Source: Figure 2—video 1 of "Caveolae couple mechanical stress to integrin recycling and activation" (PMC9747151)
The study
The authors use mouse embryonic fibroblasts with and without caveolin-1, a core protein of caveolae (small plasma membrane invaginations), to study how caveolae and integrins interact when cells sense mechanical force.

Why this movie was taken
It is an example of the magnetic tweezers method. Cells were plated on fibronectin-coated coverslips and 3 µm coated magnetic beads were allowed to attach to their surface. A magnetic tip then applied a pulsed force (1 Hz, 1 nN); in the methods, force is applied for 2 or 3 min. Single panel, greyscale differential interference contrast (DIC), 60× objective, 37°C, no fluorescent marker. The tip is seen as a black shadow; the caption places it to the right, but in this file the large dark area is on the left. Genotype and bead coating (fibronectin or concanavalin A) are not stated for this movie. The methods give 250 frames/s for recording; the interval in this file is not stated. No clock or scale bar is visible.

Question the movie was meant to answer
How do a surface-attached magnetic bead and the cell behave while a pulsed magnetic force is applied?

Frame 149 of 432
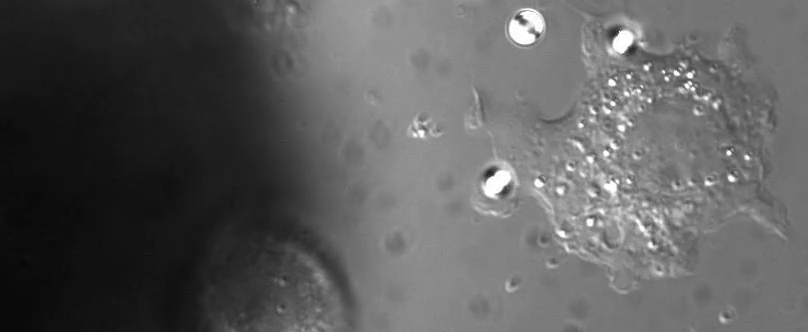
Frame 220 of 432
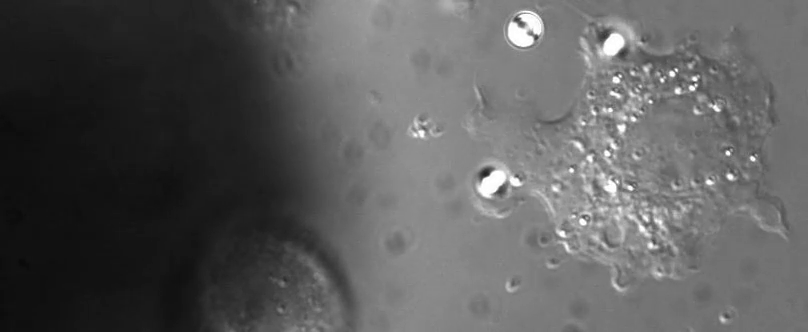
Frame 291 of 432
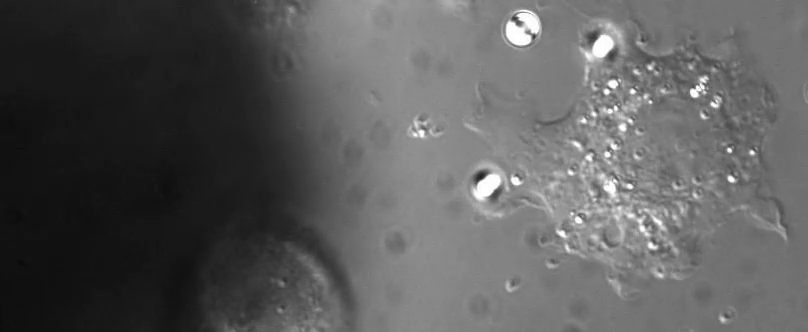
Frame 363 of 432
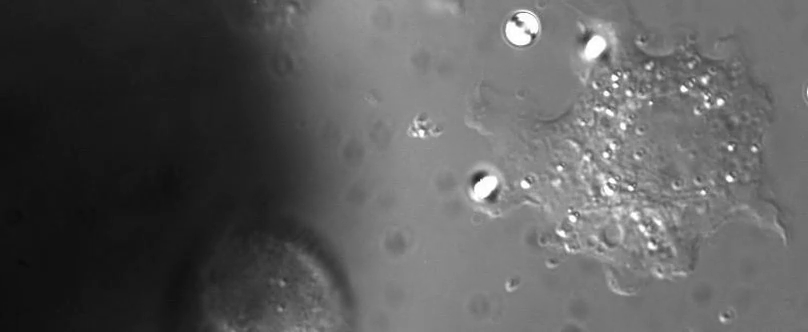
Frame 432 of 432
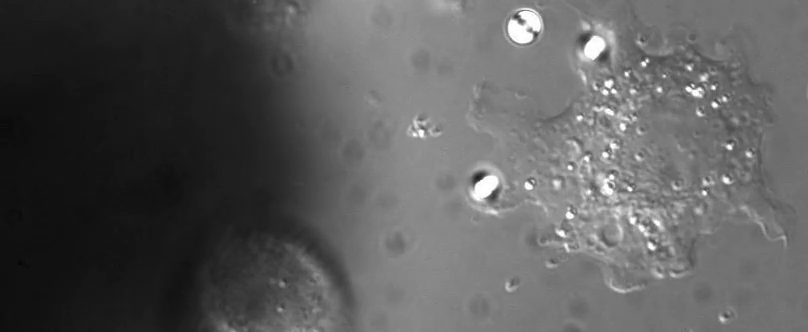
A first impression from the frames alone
The bead farther from the magnet creeps about twice as far. Seen (notes): the upper bead moves about 3.5 µm tipward and the marginal bead about 1.7 µm, and the upper bead recoils less completely from the first pulse. Known: magnetic force usually falls with distance from the tip, so the nearer bead should move more if the tethers were equal. Inference: the two sites on one cell differ in compliance or yielding. The marginal site may lie over adherent lamella, while the upper one may sit on a loosely supported edge with spare membrane. Such within-cell variation could hide or mimic a genotype effect when beads are pooled.

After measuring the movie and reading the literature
Pulled beads creep unequally but stiffen similarly
On the one cell filmed, two magnetic beads crept by different amounts (about 3.3 versus 1.7 micrometres), yet their pulse-by-pulse wobble differed by only about 20-25% and fell to about half at both; slow opposite drifts present before the magnet came on may explain part of the gap, but that could not be proved.

What could not be tested comes first. This is one cell with two attached beads in one movie, with no force calibration and no label for actin or adhesions, so the cause of any difference between the beads is open. One key check, on drift, came out weaker than I first claimed.

Seen. When the pulsed magnet comes on at frame 107, both cell-bound beads and a third bead outside the visible cell outline jump toward the tip. By the end the upper bead, farther from the magnet, rests 41.5 px nearer the tip and the marginal bead 21.7 px, about 3.3 against 1.7 µm. A second tracker agrees and three of three glass marks are still. The unequal creep is real. The claim of poorer first recoil is not: the beads recover 72% and 73%.

The beads' elastic response is much more alike than their creep. Movement per pulse is about 1.2 times larger at the upper bead, and falls to 0.49 of its start at two of two beads, while the third bead keeps 0.87. A regression that is robust to the coarse sampling gives 0.51 and 0.55, although the ratio rises to 1.5 mid-movie. The paper's readout is relative stiffening, so in this cell the creep gap would hardly alter it. Two beads cannot say whether creep affects genotype comparisons.

Why the creep differs is inference. Before force, the upper bead drifted tipward and the marginal bead away from the tip, while the third stayed still. If this continued, it would widen the gap. Correcting with the full baseline lowers the ratio to 1.12, but eight baseline windows give anything from 0.99 to 1.81, and the stretch just before force gives 1.5. All eight lower the raw ratio; only five reach 1.25 or less. I hold drift plus modest yield at 0.40, and a real difference in yielding at 0.33. Geometry may feed the latter: the upper bead starts with about 4 µm of lamella ahead and crosses it, the marginal bead starts at the front. Whole-cell drag is excluded. A twofold force difference is unlikely given the amplitudes.

The paper does not compare beads on one cell. Partial recovery, stiffening over 1 nN pulses and wide spread between beads are published for mouse fibroblasts (PMC7417586), as is position-dependent bead traction and transport on one fibroblast (PMC3556026). What remains new is one side-by-side example. A longer force-free track of both beads would be the cheapest decisive test.

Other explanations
1. Real, nearly twofold difference in yielding (first reader, softened). For: raw ratio in 2 of 2 trackers; creep over starting amplitude 4.7 vs 2.9, ratio 1.6; late rates 2.4-fold apart; ratio still 1.5 with the drift just before force (frames 81-105). Against: equal first recoil, amplitude only 1.2-1.25 times larger. About 0.33.
2. Position relative to the cell edge. For: the upper bead begins with about 54 px (4 µm) of lamella ahead and ends about 14 px from an edge that stays put until late; the marginal bead begins at the front edge. This speaks against 'upper bead on a loose edge, marginal bead on adherent lamella' as drawn, though adhesion under either bead is not visible. Against: the marginal bead also gains new lamella around it. About 0.2, and it may be the reason for rival 1.
3. Force or magnetic content twice as high at the upper bead: amplitude is only about 1.2 times higher, so it needs a cancelling stiffness. No calibration exists. About 0.05; a 20% difference is possible.
4. Whole-cell drag or stage drift: nucleus and rear move 0.05 px or less per pulse, nearby cytoplasm about 0.3 px, glass about 0, versus 7.2 px for the upper bead by the same method. Excluded.
5. Tilt, rolling or height change: real (upper bright patch 390 to about 295 px), but two trackers agree within 2 px. It cannot make a 20 px gap; effect of bead height on yield is untested.

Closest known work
PMC7417586 (opened), nearest: magnetic tweezers, fibronectin beads, mouse fibroblasts, ten 1 nN pulses. Same: partial recovery after the first pulse, stiffening over pulses, wide log-normal spread. Differs: only cells with a single bead, force held constant by bead-tip distance.
PMC3556026 (opened): several fibronectin beads on one mouse fibroblast in optical traps; traction and retrograde transport depend on position. Differs: pN traps, no pulsed pull or creep.
PMC8144563 (opened): 1 nN creep, single-bead cells; cells that kept creeping after release were discarded as active processes or detachment.
PMC5299216 (listing only): retrograde transport of a bead on a lamellipodium.
Left as new: only the side-by-side comparison of two beads on one cell under the same pulses.

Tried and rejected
My first claim that drift correction brings the ratio to 1.10-1.25 was too narrow: it used only long baseline windows; eight windows give 0.99-1.81. Dense optical flow gave false motion on blank glass, so patch correlation with a positive control was used. Checks failed partway and were rerun (16, 33). The 2.8 px late signal at the lamella edge is the bead entering the box. The first cycle in a check merges two pulses, so first recoil was read frame by frame. Fig. 7 video 1 unsuitable. Ten literature queries, open PMC only, gave no same-cell creep comparison under magnetic pull.

